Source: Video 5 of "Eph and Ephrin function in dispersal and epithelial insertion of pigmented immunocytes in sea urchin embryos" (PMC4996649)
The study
The authors follow pigmented immunocytes of Strongylocentrotus purpuratus, which arise in the vegetal plate, become mesenchyme, migrate and enter the ectoderm. They test what the receptor Sp-Eph and its ligand Sp-Efn do in this.

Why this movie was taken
It is part of the basic description of live immunocyte behaviour, here a cell already inserted in the ectoderm. No perturbation is stated. Single panel, one green fluorescence channel on black. The caption does not name the label; elsewhere the paper uses GFP reporters for immunocytes, membranes or actin, so which one is shown is unsure. Confocal live imaging at about 16°C; the sequence is stated to last 30 min (50 frames in the file). Embryo age and frame interval are not given, and no clock or scale bar is visible in the two frames.

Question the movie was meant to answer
What do the surfaces of an inserted immunocyte do over time, and does its shape or position change?

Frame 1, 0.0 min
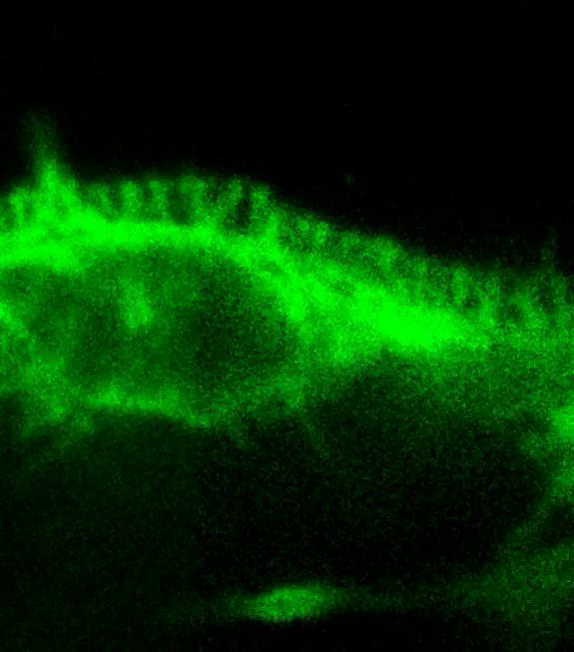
The sea urchin ectoderm is a single layer of polarised, ciliated cells whose apical microvilli reach into the extracellular hyaline layer and whose basal surfaces face the blastocoel. Pigmented immunocytes begin as mesenchyme, migrate and insert among these cells, where, from other work, they act in larval defence. The paper tests how Sp-Eph and Sp-Efn guide that journey. This unperturbed movie asks a simpler question: once inserted, does an immunocyte rest, or do its surfaces keep moving?

Here the epithelium is intact and polarised. Regularly spaced microvilli stand along its outer face above a strongly labelled apical cortex, and one taller projection rising from a broad base is probably a cilium. This pattern fits a reporter of actin or membrane, though the label is not named. Beneath the cortex, a rounded cell body has a dim interior and a thinner labelled basal edge, with signal extending toward the blastocoel. An intensely labelled mass lies just under the microvilli beside it; either could belong to the immunocyte, or the mass could be a dense cell contact, so identity must wait for behaviour. Deeper, a spindle-shaped body with thin extensions is probably a mesenchyme cell or process in the blastocoel. One frame cannot show whether any surface is active.

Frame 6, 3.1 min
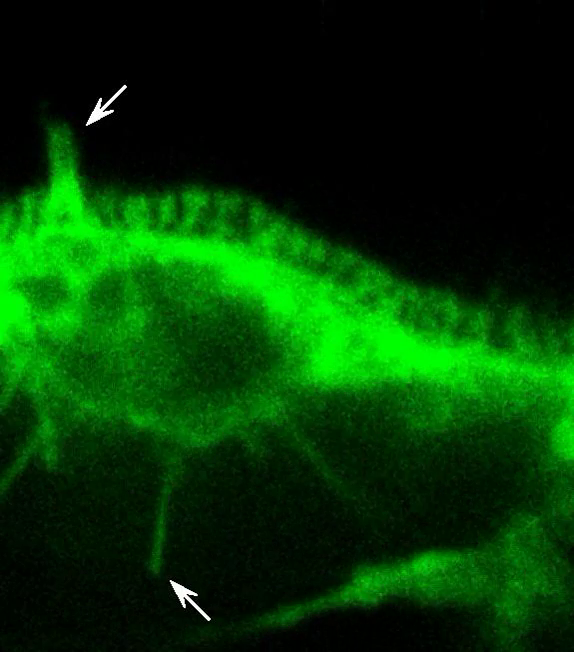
The basal side of this epithelium is not at rest: the rounded cell sends a thin, straight filopodium into the blastocoel. It is absent early in the interval, about half-length by 1.8 min and longest near 2.4 min, then about a fifth shorter now. Such fast growth probably reflects actin polymerising at the tip of a parallel bundle, with retrograde flow beginning to win as it shortens, though a process tilting through the optical section could look similar. Other slender basal processes remain out on either side, so the cell may be probing the blastocoel matrix or neighbouring cells.

The apical projection stays upright and becomes blunter, thick as several microvilli, but from 2.4 min a faint thread continues beyond its blunt top. The cilium reading therefore still fits, with the stout part as a broad labelled base, although the authors' arrows mark it together with the basal filopodium and may intend it as an immunocyte protrusion. The microvilli keep their spacing while the cell body holds its place. Deeper, the mesenchymal process loses its discrete swelling and thickens toward its larger cell body, by contraction, cytoplasmic flow or a turn through the section.

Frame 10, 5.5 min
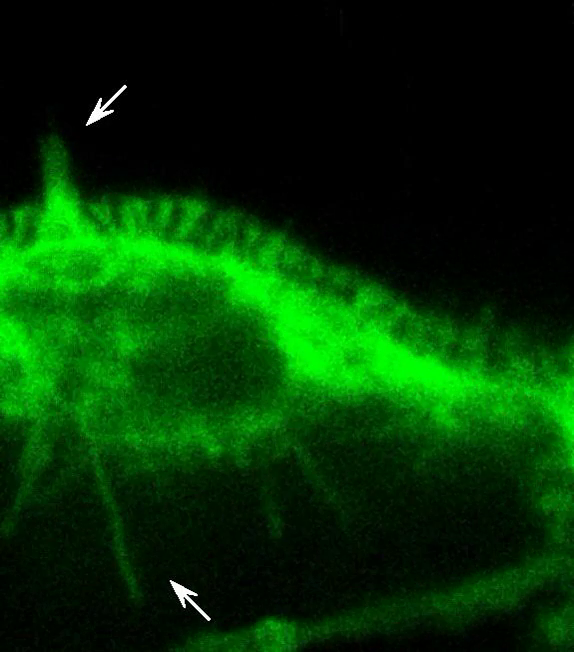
The rounded cell's basal surface swaps filopodia while the cell itself stays in place. The central filopodium shortens to a stub by 4.3 min, pauses or regrows slightly at 4.9 min and is gone by 5.5 min. Meanwhile a new filopodium appears at the cell's flank by 4.3 min and is still lengthening. Stub and new process coexist, so this is turnover, not one process sweeping sideways. A shorter process also becomes clearer nearby, while the long oblique one dims and shortens by 5.5 min, perhaps partly by leaving the optical section. Growth and retraction side by side suggest that each actin bundle is controlled locally, so the cell can sample the blastocoel without migrating.

The apical projection persists almost unchanged, so it is more stable than the basal filopodia, as a cilium would be.

In the mesenchymal process, the swelling reappears by 3.7 min, then sits progressively farther from the large cell body as the strand behind it thins into an even cable. This weakens my earlier idea of flow or contraction toward the body: cytoplasm is probably moving outward, or the strand is being drawn out under tension.

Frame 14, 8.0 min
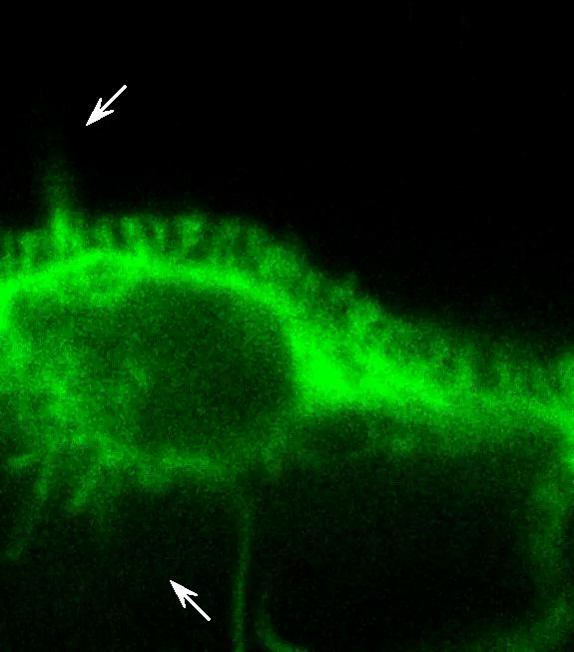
The rounded cell is still turning over its basal filopodia, and one now briefly reaches the mesenchymal process. The flank filopodium holds its length until 6.1 min, then loses over half of it by 6.7 min and fades to a stub. On the opposite half of the basal surface, a short new filopodium at 6.1 min doubles in length by 6.7 min, its tip abutting the swollen part of the mesenchymal process. At 7.3 min only a thin bridge joins the two, and by 8.0 min they run side by side with a clear gap, although the filopodium's tip now lies outside the field. Contact is plausible, but neither adhesion nor signalling is shown. The mesenchymal process sinks away from the epithelium and ends in a hook, more than the tissue's slight overall drift explains, so it is probably slackening or being pulled back.

The apical projection narrows and dims from 6.7 min, losing its broad base, while a faint thread still rises above it. That fits a cilium tilting out of focus better than retraction, and a small focal shift would also explain the larger, clearer cell interior. The cell body itself stays put.

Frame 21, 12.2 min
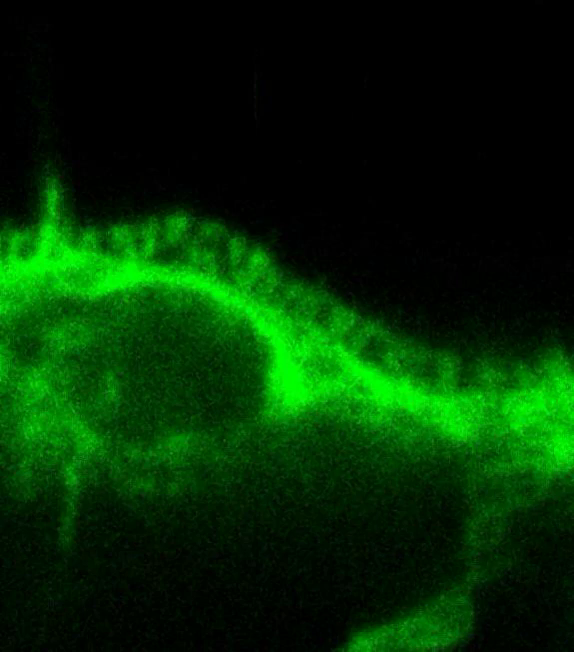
The rounded cell withdraws the filopodium that had met the mesenchymal process. Its tip is forked and clearly apart from that process at 8.6 min, shrinks to a small knob by 9.2 min, and the filopodium loses about half its length by 9.8 min. Visible contact was therefore brief, seen only at 6.7 to 7.3 min. Several short oblique filopodia remain around its base at 11.0 min, but by 12.2 min only one clear process persists, at the cell's far flank. Retraction now outpaces new growth, probably as tip polymerisation slows, although processes may also leave the optical section.

The mesenchymal cell body shifts along the blastocoel by more than the tissue drifts, while a thin strand bearing a small hollow swelling links it to the ectoderm, perhaps as a tether. Label at the swelling's rim rather than its interior favours a membrane reporter.

The apical projection brightens again and carries a long, faint thread, so its dimming was probably not retraction and a cilium with a labelled base is the better reading. In membrane-GFP ectoderm filmed in the same study, cilia likewise rise from broad, conical bases. The dense mass opens into a narrow lateral edge and a separate cortical band, favouring a cell contact over a cell body.

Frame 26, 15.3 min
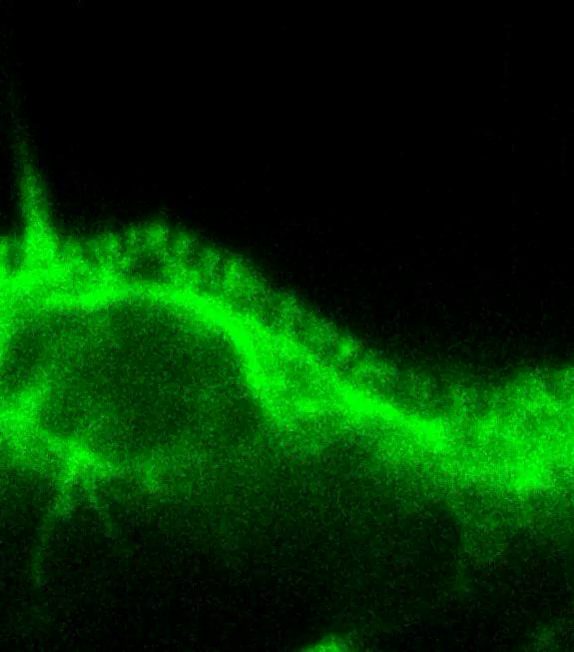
The rounded cell resumes basal protrusion, this time by branching out from one site, so the retraction I described last time was a pause rather than a shutdown. Beside the surviving flank filopodium, a stub appears by 12.9 min and lengthens until the two form a diverging pair of similar length at 14.1 min. The older one then extends again, mostly after 14.7 min, while its sister stays about the same length. Their shared base becomes strongly labelled, probably a membrane-rich foot from which both processes arise; whether actin is also concentrated there is not shown. Their tips still grow independently. The cell body moves only with the tissue.

The mesenchymal cell withdraws deeper and largely leaves view. Its strand still reaches toward the ectoderm at 14.1 min, but by 15.3 min only a short process and dim swelling remain there, so the tether has either parted or left the optical section.

The apical projection thickens at its base and tapers into its long thread, further favouring a cilium, although its slow tilt shows no beating. The lateral and cortical bands now outline a wedge-shaped profile, probably a neighbouring cell.

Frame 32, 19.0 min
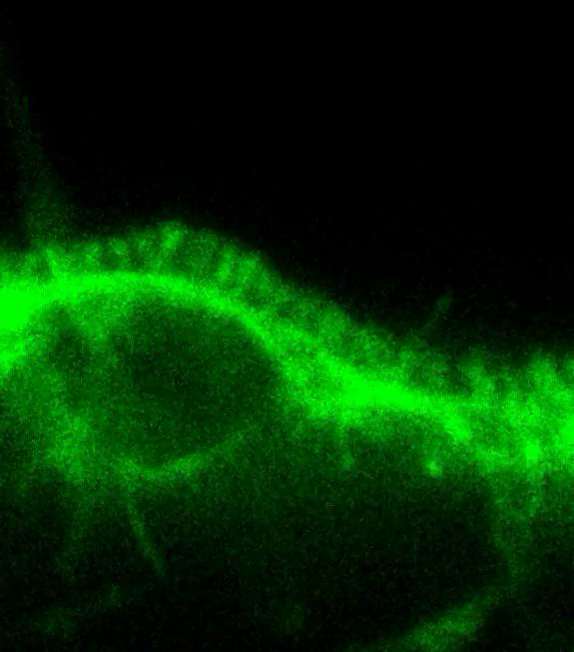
The rounded cell keeps both sister filopodia while staying in place within the drifting tissue. The older one dips slightly in length near 17.8 min, recovers by 18.4 min and dims to about half its earlier brightness without retracting, so it is probably tilting out of the optical section. The younger one dims and shortens until 17.8 min, then lengthens by about three-quarters by 19.0 min, when the two are similar in length and the younger is the brighter. Over the last minute or so they lengthen together, so growth of one does not require loss of the other. A third stub appears by 15.9 min but does not last. The labelled patch at their shared base disperses as a thin, continuous basal cortex sharpens; label may spread along the cortex, or the section may have moved.

A focal shift probably contributes, because the apical projection fades from 17.8 min while a slender new projection emerges above neighbouring ectoderm. The fading therefore need not mean retraction. Those neighbours also bear short, knobbed basal processes, so such protrusions may not be unique to the immunocyte; the same study's membrane-GFP movie shows ordinary ectodermal cells extending them too.

The mesenchymal strand can be traced to the ectoderm again from 15.9 min and joins a thickening cell process by 19.0 min. My suggestion that it might have parted now looks unlikely; it probably just left the section.

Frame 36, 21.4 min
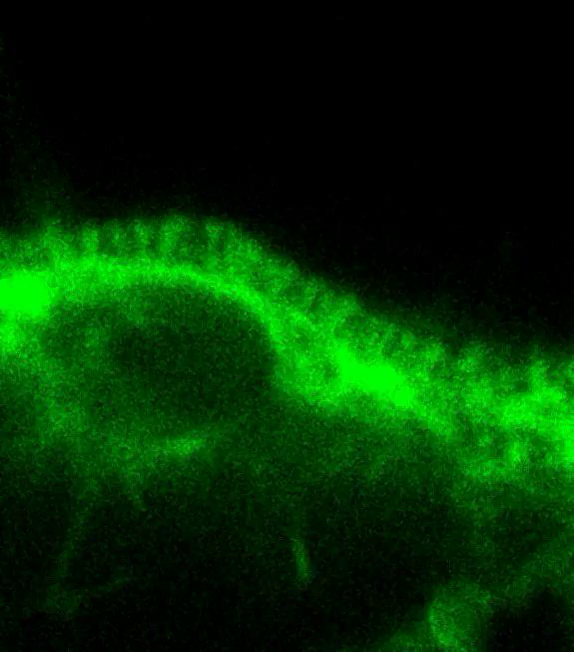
The rounded cell extends its older flank filopodium while the younger sister retracts, without moving its body. The younger loses about a third of its length by 20.2 min and two-thirds by 21.4 min, remaining a stub. The older sister, dim but continuously present, lengthens by about a third between 19.6 and 20.8 min until its tip reaches a labelled spot and oblique strand already present in the blastocoel. Whether they touch or merely overlap is unclear. Opposite behaviour of two neighbouring bundles fits local control of each. The basal cortex also breaks from a continuous line into one short patch.

A slender process appears nearly full length by 20.2 min beneath the neighbouring ectoderm, its base barely traceable. Such abrupt appearance suggests entry into the section as much as growth. Focus is probably still shifting, since the neighbours' basal knobs and both apical projections fade.

The mesenchymal cell changes most: its elongated process becomes a rounded, dim-centred profile with a broad arm by 20.8 min, probably as it rounds up or turns through the section, while its ectodermal strand becomes indistinct.

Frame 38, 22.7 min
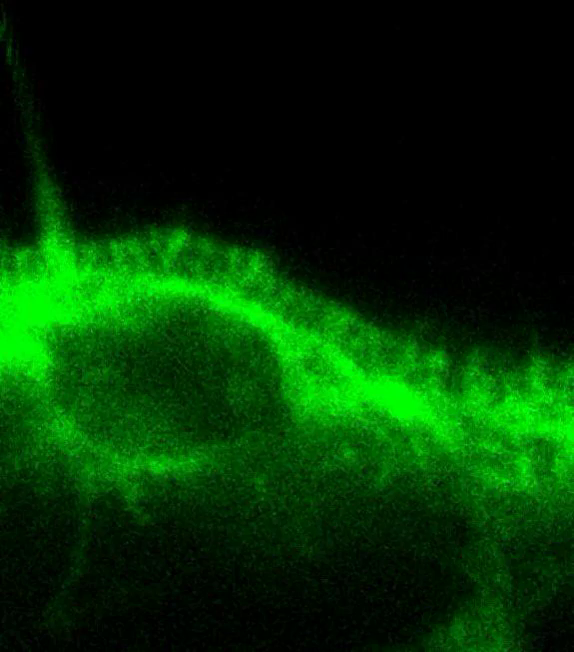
The rounded cell stays seated in the ectoderm and keeps its flank filopodium extended, while its younger sister remains a short, slightly kinked stub. The oblique strand at the filopodium's tip fades, so a lasting connection between them is not supported. The basal cortex, a single patch earlier, again forms a nearly continuous rim around the cell's underside.

The apical projection returns with its broad base and long thread, mostly after 22.0 min, where only a faint haze stood before. Recovery at full length in well under a minute fits a cilium re-entering the section better than regrowth, so its earlier fading was probably not retraction. The same shift probably sharpens the basal rim and enlarges the dense mass at the cell's side.

The isolated process beneath the neighbouring ectoderm shrinks to its tip by 22.0 min and then vanishes, consistent with leaving the section. The mesenchymal cell loses its rounded outline and again shows a broad arm toward the ectoderm, which favours turning through the section over lasting rounding.

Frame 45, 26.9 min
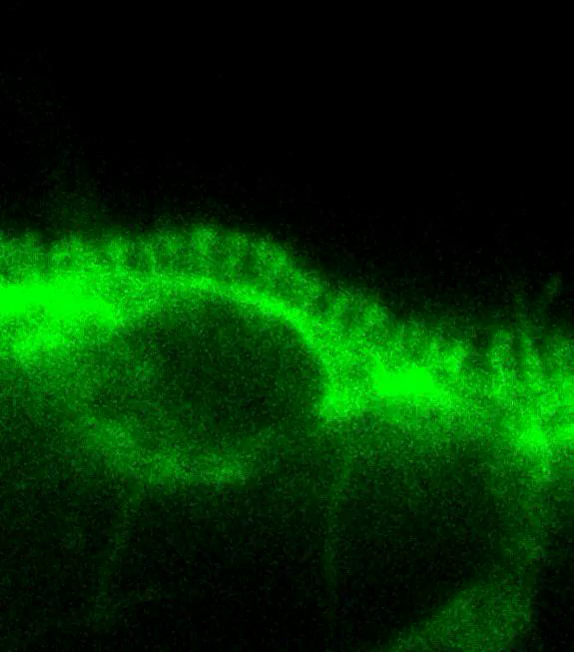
The rounded cell pauses in its filopodial exchange. The flank filopodium keeps most of its length for about four minutes and travels with the cell as the tissue drifts. It is the older of the two sisters, present without a break since at least 12.2 min, so it has lasted about 15 minutes while others came and went within a few. A balance between actin assembly and retrograde flow, or a grip on blastocoel matrix, could hold it. The younger sister's stub is gone by 23.9 min.

A long process becomes clear beneath the border with the wedge-shaped neighbour by 26.9 min. It was a faint trace from 24.5 min, so it probably came into the section at least partly. Either cell could own it.

The apical projection fades over the same period while slender projections sharpen above neighbouring ectoderm, again pointing to focus rather than retraction.

The mesenchymal cell shows a tapered body with an arm running up to a strongly labelled spot at the ectoderm's base. This lasting link supports attachment, although adhesion itself is not shown.

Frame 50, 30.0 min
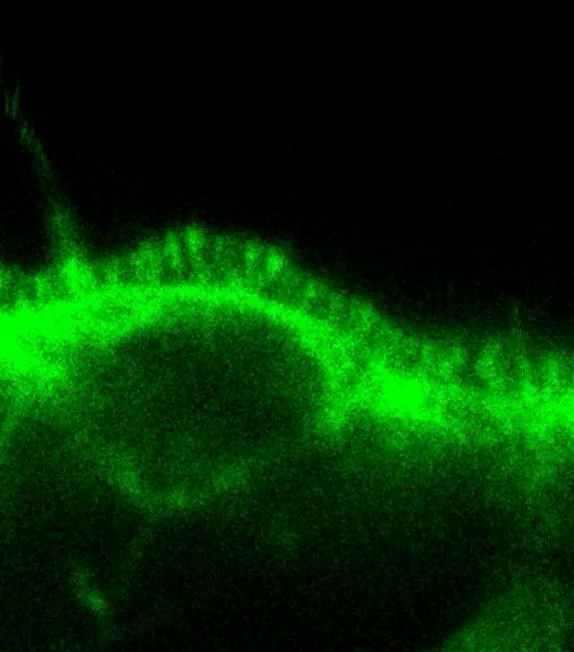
The rounded cell ends the movie as it began, seated in the ectoderm while its basal surface stays changeable. Its flank filopodium still reaches into the blastocoel but dims by 30.0 min. Beside its tip a compact, strongly labelled body appears at 27.6 min and persists, perhaps part of another cell's process; contact is unproven. The basal cortex thins and draws toward the filopodium's base, possibly under tension, though focus also shifts.

The process beneath the wedge-shaped neighbour's border is long until 28.2 min, about half-length by 28.8 min and gone by 29.4 min, fitting rapid retraction or exit from the section.

The apical thread curves sharply at 28.8 min, straightens by 29.4 min and has a broken, doubled tip at 30.0 min, probably from moving during the scan. Its flexibility strengthens the cilium reading and weakens my inference from the absence of visible beating; these frames are too slow to resolve a beat.

The mesenchymal arm loses its visible ectodermal link, so lasting attachment remains unproven.

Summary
Sea urchin ectoderm is a polarised epithelium whose apical microvilli face outward and whose basal side borders the blastocoel. A rounded cell, presumably the inserted immunocyte, stays seated there for 30 min and shifts mainly with the drifting tissue. Its basal surface remains active. A filopodium extends by 2.4 min and is gone by 5.5 min as another grows at the flank. A third abuts a mesenchymal process at 6.7 to 7.3 min, stands apart by 8.0 to 8.6 min and loses half its length by 9.8 min. After a lull at 12.2 min, a sister buds beside the one surviving flank filopodium (12.9 to 14.1 min), persists with it, then retracts between 19.6 and 23.9 min. The flank filopodium dims but never disappears: it lengthens by about a third at 19.6 to 20.8 min and lasts to the end, about 18 min in all. Actin assembly and retrograde flow, controlled bundle by bundle, probably drive this turnover. Apically, microvilli persist, and a tall projection with a long thread, probably a cilium, fades and returns with focus. Below, a mesenchymal cell moves and turns, and its strand to the ectoderm is visible only intermittently.

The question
The movie answers partly. The basal surface is clearly dynamic: most filopodia grow, retract and are replaced within minutes, best seen at 2.4 to 5.5, 6.1 to 9.8 and 12.9 to 21.4 min, while one persists. The body does not migrate relative to its neighbours. It keeps its rounded, dim-centred profile at 0, 15.3 and 30.0 min, with modest changes in outline that focus could explain. The apical surface is harder to judge, because its main projection is probably a cilium and it fades and returns with focus (19.0 to 22.7 min). Cell identity stays uncertain: ordinary ectodermal cells in the same study's membrane-GFP movie also bulge basally and extend basal processes, and no immunocyte marker is visible here. The label resembles that membrane reporter more than Lifeact, so it does not report actin directly. A single optical section leaves some disappearances uncertain. Function is not tested.

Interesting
1. Sister filopodia share a labelled base yet differ greatly in lifetime: about 18 min against about 10. They lengthen together at 17.8 to 19.6 min, then one retracts as the other extends, so a simple contest for a shared actin pool is not required. The survivor reaches a labelled spot in the blastocoel by 20.8 min, so tip anchorage might stabilise it; this is speculative, because it had already outlived earlier filopodia. Fast volumetric imaging of membrane and actin reporters, with laser release of the tip, would test it.

2. A basal filopodium abuts a mesenchymal process at 6.7 to 7.3 min, before that process sinks away. This could be contact signalling or repulsion, possibly through Eph and ephrin. Confidence is low, since overlap in one section could mimic contact. Two-colour mosaic labelling in volumes would show touch, and Sp-Eph or Sp-Efn knockdown would show whether retraction depends on them.

3. The apical projection carries a flexible thread (faint from 2.4 min, streaked at its tip at 22.7 to 23.3 min, curved at 28.8 min), suggesting a cilium with a broad labelled base, perhaps a microvillar collar. In the membrane-GFP movie, beating cilia break into scan streaks above similar conical bases. I am fairly confident of the cilium, less of its owner. Acetylated tubulin staining, an immunocyte marker and high-speed imaging would settle both and show whether it beats.

